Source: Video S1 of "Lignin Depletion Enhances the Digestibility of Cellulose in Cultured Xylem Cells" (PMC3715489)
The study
The authors use single xylem cells (tracheary elements), differentiated in culture from Zinnia elegans leaf mesophyll cells, to study how the lignin content of the cell wall relates to enzymatic digestion of cellulose. These cells have prominent secondary wall thickenings made mainly of cellulose, hemicellulose and lignin.

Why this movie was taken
It follows cells by time-lapse brightfield microscopy (40X oil objective) during incubation with cellulase, an endoglucanase from the fungus Trichoderma viride, in citrate buffer, pH 5.0, with the temperature set to 50°C. There is no fluorescent marker; the grey image shows cell and wall morphology only. Left panel: untreated cells. Right panel: cells pretreated with acidified sodium chlorite (ASC), an oxidative chemical treatment used to extract lignin. Both panels have cellulase. Cells were attached to poly-lysine-coated glass. 13 frames, 15 min apart, over 3 h; printed clock is hours:minutes, 00:00 to 03:00. Scale bar 20 µm.

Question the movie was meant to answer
What, if anything, happens to the morphology of the cells and their wall thickenings during incubation with cellulase, in each panel?

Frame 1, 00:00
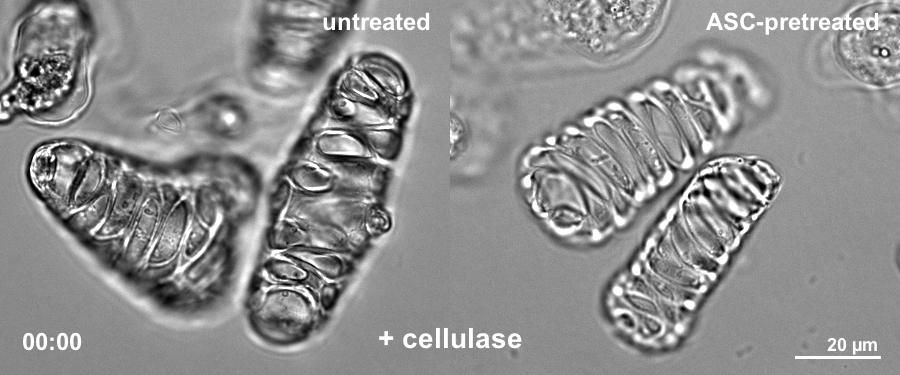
These are tracheary elements, the water-conducting cells of xylem, formed here from single leaf mesophyll cells. Such a cell lays down secondary wall as bands over a thin primary wall, typically along tracks set by cortical microtubules. It then dies and clears its contents; in Zinnia, active lignification of the bands continues after death, supplied by living neighbours (PMC5357506). In the plant, cellulose gives the bands tensile strength, while lignin stiffens and waterproofs them so the hollow tube resists collapse under suction. Lignin also shields cellulose from enzymes, and that is the barrier being tested: cellulase is given to intact walls and to walls oxidised by ASC, in acidic, hot buffer that suits a fungal enzyme and that no living plant cell would tolerate for long.

At the start, all four main cells keep their shape and their thickenings. The two untreated cells have dark, strongly refracting walls; one is banded, the other has a net-like wall with oval gaps. The ASC-pretreated pair carry closely spaced, roughly transverse bands that end as bright beads along the cell edges, so pretreatment alone has not dismantled the skeleton. The difference in pattern probably reflects normal variation between cells, and brightfield cannot show how much lignin was removed. The rounder, granular cells nearby, without bands, are probably undifferentiated mesophyll cells.

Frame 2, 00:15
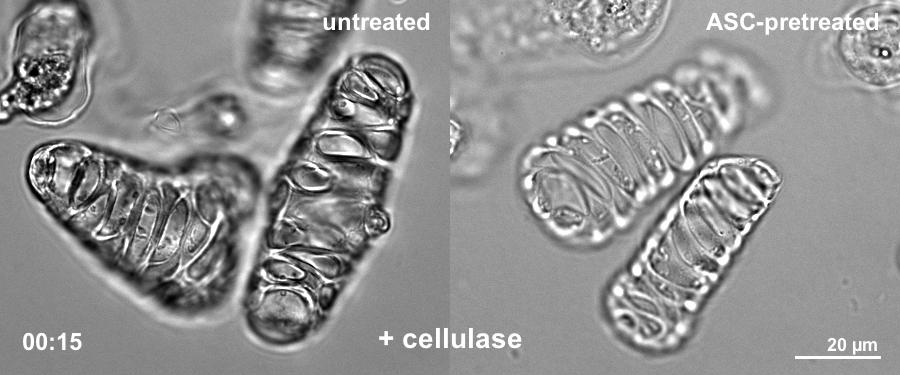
The ASC-pretreated tracheary elements probably begin to lose wall material within the first 15 minutes in cellulase. In the larger cell the bands and their edge beads have lost roughly a fifth of their contrast, and the bands near its rounded end about a third; the smaller cell has lost about a tenth. A band stands out in brightfield because its packed polymers refract light more than the buffer, so cutting and dissolving cellulose, or water entering a loosened wall, would weaken it. The round cells beside them keep their contrast, which argues against a simple change in illumination. More small granules show between the larger cell's bands, probably leftover contents in the dead lumen or pieces of wall.

Both pretreated cells keep their outline, and every band is still in place. An endoglucanase cuts cellulose chains internally, probably starting in the less ordered regions, so a band can thin without giving way.

The untreated cells keep their bands and pores at full contrast in the same enzyme. The sharper bands in the tapered cell fit a small change of focus or tilt. A lag in enzyme entry could still explain part of their stability this early.

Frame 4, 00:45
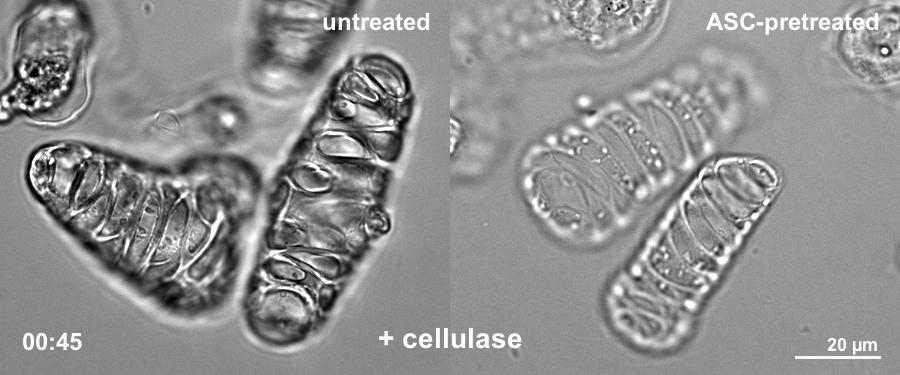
The ASC-pretreated tracheary elements are probably losing wall material quickly now, while the untreated ones resist. By 00:45 the larger cell's walls have fallen to about 60% of their starting contrast and the smaller cell's to about 70%, and each step fades further than the last. In the smaller cell, both the bands and the edge beads weaken. A slight focus change contributes, since texture in the neighbouring round cells also shifts, but those cells lose less than a tenth of their contrast.

This pace fits digestion of exposed cellulose. In the study's companion polarized-light movie, another ASC-pretreated cell has lost about three quarters of its signal, which reports ordered cellulose, after 45 minutes in cellulase, while a pretreated cell without cellulase stays bright.

Both pretreated cells keep their length and width, and the bands stay in register, so something in the wall still holds the pattern. Granules stand out between the fading bands, probably residual contents seen through clearer wall, or wall debris.

The untreated cells keep their bands, pores and dark edges in the same enzyme, which fits lignin shielding their cellulose.

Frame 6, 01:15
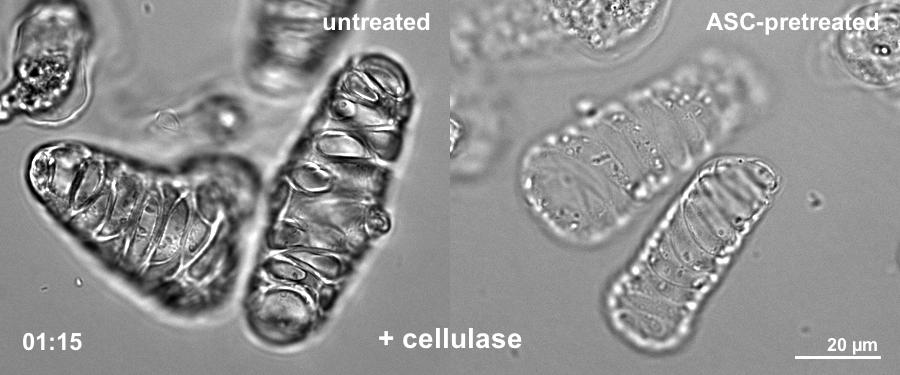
The ASC-pretreated tracheary elements keep losing wall density, probably as cellulase removes cellulose from their bands. In the larger cell the bands have faded to thin traces at about half their starting contrast, and in the smaller cell the bands near the broad lower end are almost gone while those near the upper end are soft stripes. Focus shifts at 01:00, but the neighbouring round cells regain contrast at that step while both tracheary elements keep fading, so focus cannot account for the loss. Edge beads in the smaller cell are dimmer too, by about a quarter since the start.

Neither pretreated cell has shrunk, and what remains of the bands stays in register. Granules in the larger cell are now crisp against the pale wall, another sign that the bands are not merely blurred. Hemicellulose, residual lignin and the primary wall probably keep the form as cellulose goes; in poplar, chlorite took out about 75% of the lignin but less than 10% of the xylose (PMC5237506).

The untreated cells retain every band and pore at 01:15, still consistent with lignin limiting enzyme access. Their picture at 01:00 is the same image as at 00:45, so it adds no separate evidence.

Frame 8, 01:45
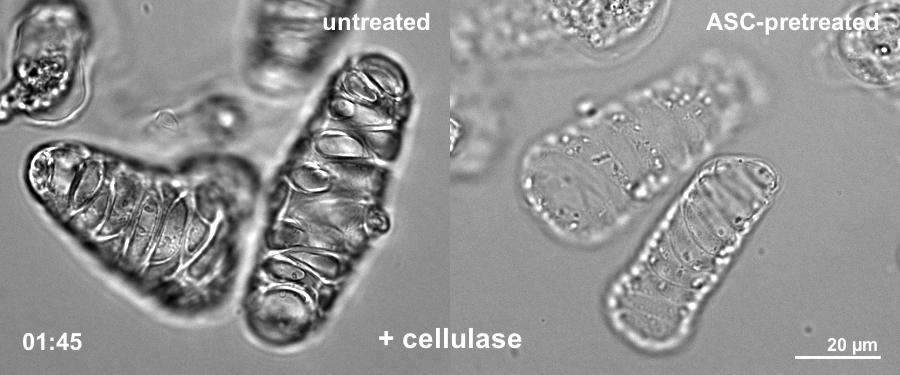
The ASC-pretreated tracheary elements go on fading, now more slowly. The smaller cell slips from about 63% to 57% of its starting contrast: its lower bands are nearly erased, its upper stripes are paler, and the scalloped edge at its broad end is smoothing into an even outline as the beads weaken. The larger cell changes little, from 49% to 46%, its bands reduced to thin traces. The round cells alongside keep their contrast, so this looks like continued loss from the wall.

A fast start followed by a slow tail is what digestion would give as the easily reached cellulose runs out. The companion polarized-light movie follows a similar course, with less than a tenth of the ordered-cellulose signal left in its treated cell by 01:45. Crystalline regions that resist an endoglucanase, or enzyme losing activity in the heat, could also slow the loss.

Cell length, width and band spacing hold, so the remaining polymers keep the form without most of the bands' original density.

The untreated cells keep every band and pore, as lignin shielding predicts. Small granules between the tapered cell's bands change slightly, probably loose remnants in the dead lumen.

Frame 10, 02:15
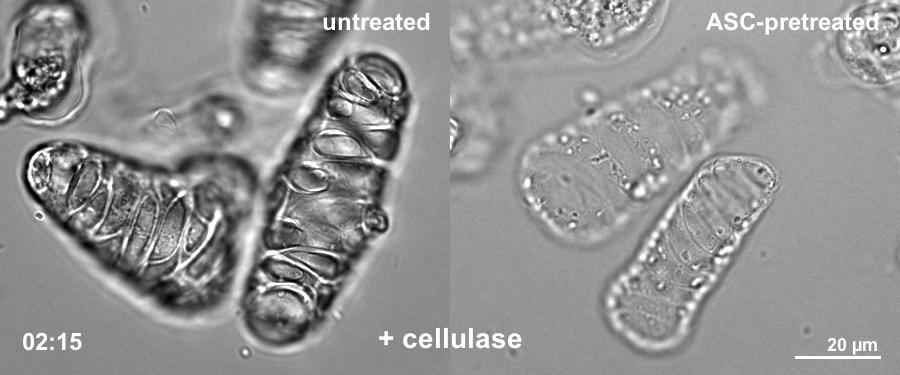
The smaller ASC-pretreated tracheary element is still losing band contrast after two hours in cellulase, while the larger one has almost levelled off. The smaller cell falls from about 57% to 52% of its starting contrast, with paler upper stripes and weaker edge beads; the larger stays near 45%, with faint band traces and crisp granules. A particle beside the larger cell blurs or moves briefly at 02:15, but the round cells keep their contrast and the smaller cell's loss follows its earlier trend, so digestion explains it better than focus. The different timing probably reflects how much cellulose each wall held, how well ASC opened it, or how freely enzyme reached it.

Both cells keep their length and width. That is a weak test of wall strength: a dead tracheary element has no turgor, and in buffer it feels no xylem suction, so its wall carries little load. The bands could lose most of their cellulose without the cell collapsing.

The untreated cells keep every band, pore and dark edge. The two panels have therefore separated in their bands, though not in overall shape, as expected if lignin shields cellulose.

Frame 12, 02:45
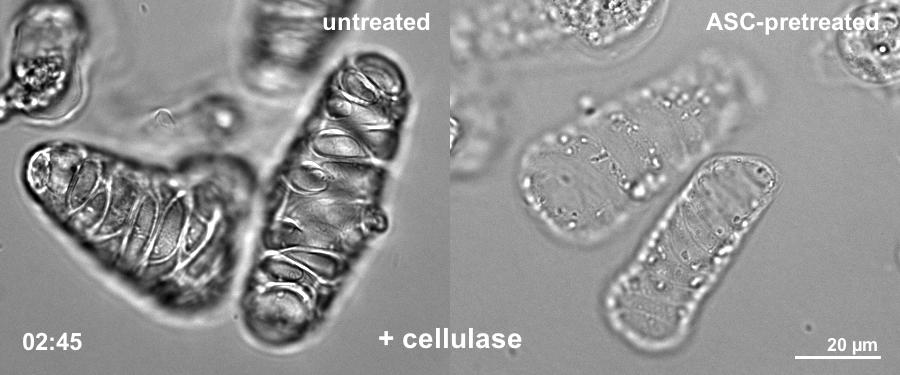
The ASC-pretreated tracheary elements are close to the end of their visible wall loss. The smaller cell pales a little more, from about 52% to 48% of its starting contrast, mostly in its upper stripes and edge beads, and the larger cell holds near 43%. Their outlines do not move. Granules in the larger cell remain in the same places, so they are probably stuck to the residual wall or to dried-down cell contents and no longer drift.

What remains is probably a ghost of the wall: hemicellulose, leftover lignin, the primary wall and perhaps some resistant crystalline cellulose, which together keep the cell's form and faint traces of the bands. Brightfield cannot say which of these it is. Measuring the remaining cellulose, or the released sugar, would.

The untreated cells keep each band and pore, including the small side bulge on the net-walled cell. They have drifted slightly and lost only a few percent of contrast, so lignin probably keeps much of the enzyme out. Unchanged form still does not exclude limited cutting inside those walls.

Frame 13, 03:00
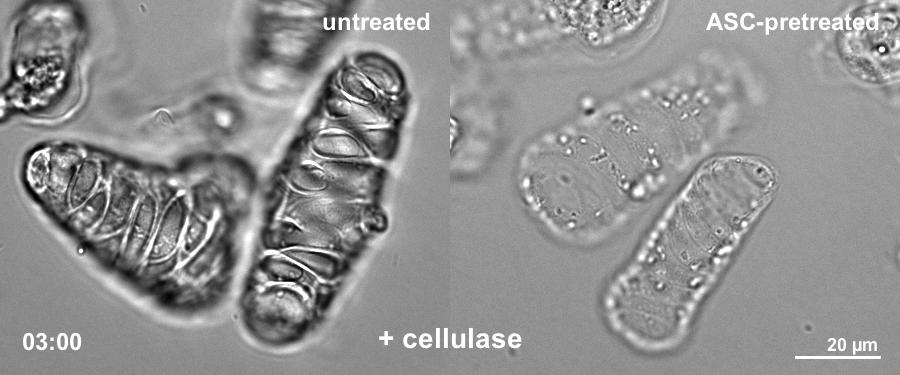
The tracheary elements end three hours in cellulase with their outlines standing in both panels, but only the untreated cells still have solid thickenings. The last 15 minutes bring almost no change. The untreated cells keep every band, oval pore and the side bulge, at more than 90% of their starting contrast. The ASC-pretreated cells are left with thin band traces, weakened edge beads and less than half their starting contrast, inside outlines whose width has changed by only a few percent.

Over the whole movie, neither pair shrinks or breaks apart. The pretreated bands faded in place, fastest in the first hour, earlier in the larger cell and more gradually in the smaller. Sharp granules within them and steady round cells beside them make focus a poor explanation.

The best reading is that ASC opened the walls, probably by removing lignin, and cellulase then took away or loosened much of the bands' cellulose, while hemicellulose and other undigested polymers kept the form. This movie lacks its own enzyme-free control. The companion polarized-light movie supplies one: a pretreated cell without cellulase keeps its ordered-cellulose signal for six hours, while one with cellulase loses nearly all of it. Gross outline is therefore a poor readout of digestion; the bands are a better one.

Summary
Tracheary elements die as they mature, leaving secondary wall thickenings in which lignin surrounds cellulose and can keep enzymes out. Over three hours in cellulase, the untreated elements keep their bands, net-like wall and dark edges; their small late changes fit focus drift or slight movement.

The ASC-pretreated elements keep their length, width and outline, but their thickenings fade in place. The loss is visible by 00:15 and fastest in the first hour. The larger cell falls to about half its starting contrast by 01:15 and then nearly levels off; the smaller fades more gradually, to just under half by 03:00.

Focus contributes little. When it shifts at 01:00, neighbouring round cells regain contrast while both tracheary elements keep fading, and granules within the larger one stay crisp. I therefore think wall material was lost or loosened. Oxidation probably opened cellulose to the endoglucanase, while undigested polymers, perhaps including hemicellulose, preserved the form. In poplar, chlorite removed about 75% of the lignin but less than 10% of the xylose (PMC5237506).

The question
Untreated cells show no clear loss of shape or thickenings (compare 00:00 with 03:00). ASC-pretreated cells retain their overall shape, but their thickenings fade strongly, mostly between 00:00 and 01:45, with slower further fading in the smaller cell. No cell collapses or breaks apart.

The movie answers the morphological question. It fits lignin limiting digestion, yet does not prove it: there are two main cells per panel, no enzyme-free ASC control in this movie, and no measure of cellulose. The study's companion polarized-light movie helps: a pretreated cell without cellulase keeps its signal from ordered cellulose for six hours, while one with cellulase drops to about an eighth by 01:15 and to a few percent by 03:00. Cellulase, more than ASC alone, is thus the likely cause here. ASC's other effects on the wall could still contribute to access.

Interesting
1. Cell outline outlasts the bands in both pretreated elements. A resistant primary wall or residual noncellulosic network may hold the form, and with no turgor or suction the wall carries little load. The observation is secure, the cause uncertain. Staining cellulose and xylan before and after digestion, then adding xylanase, would test it.

2. Granules become conspicuous in the pretreated elements as the bands fade; some are present from the start, and in the larger cell many then stay in nearly the same places through 03:00. They could be residual contents, heat-aggregated protein or wall debris trapped on the wall. I am confident of the pattern but not their identity. Protein, lipid and cellulose stains, with heated enzyme-free controls, would distinguish these.

3. Rounder cells without visible bands also keep their outlines in both panels, although their walls are probably unlignified. Pectin and hemicellulose may hold primary walls together, or the enzyme may act weakly on them. Confidence is moderate, since several are partly outside view or focus. Adding pectinase or exoglucanase and measuring released sugars would test this.

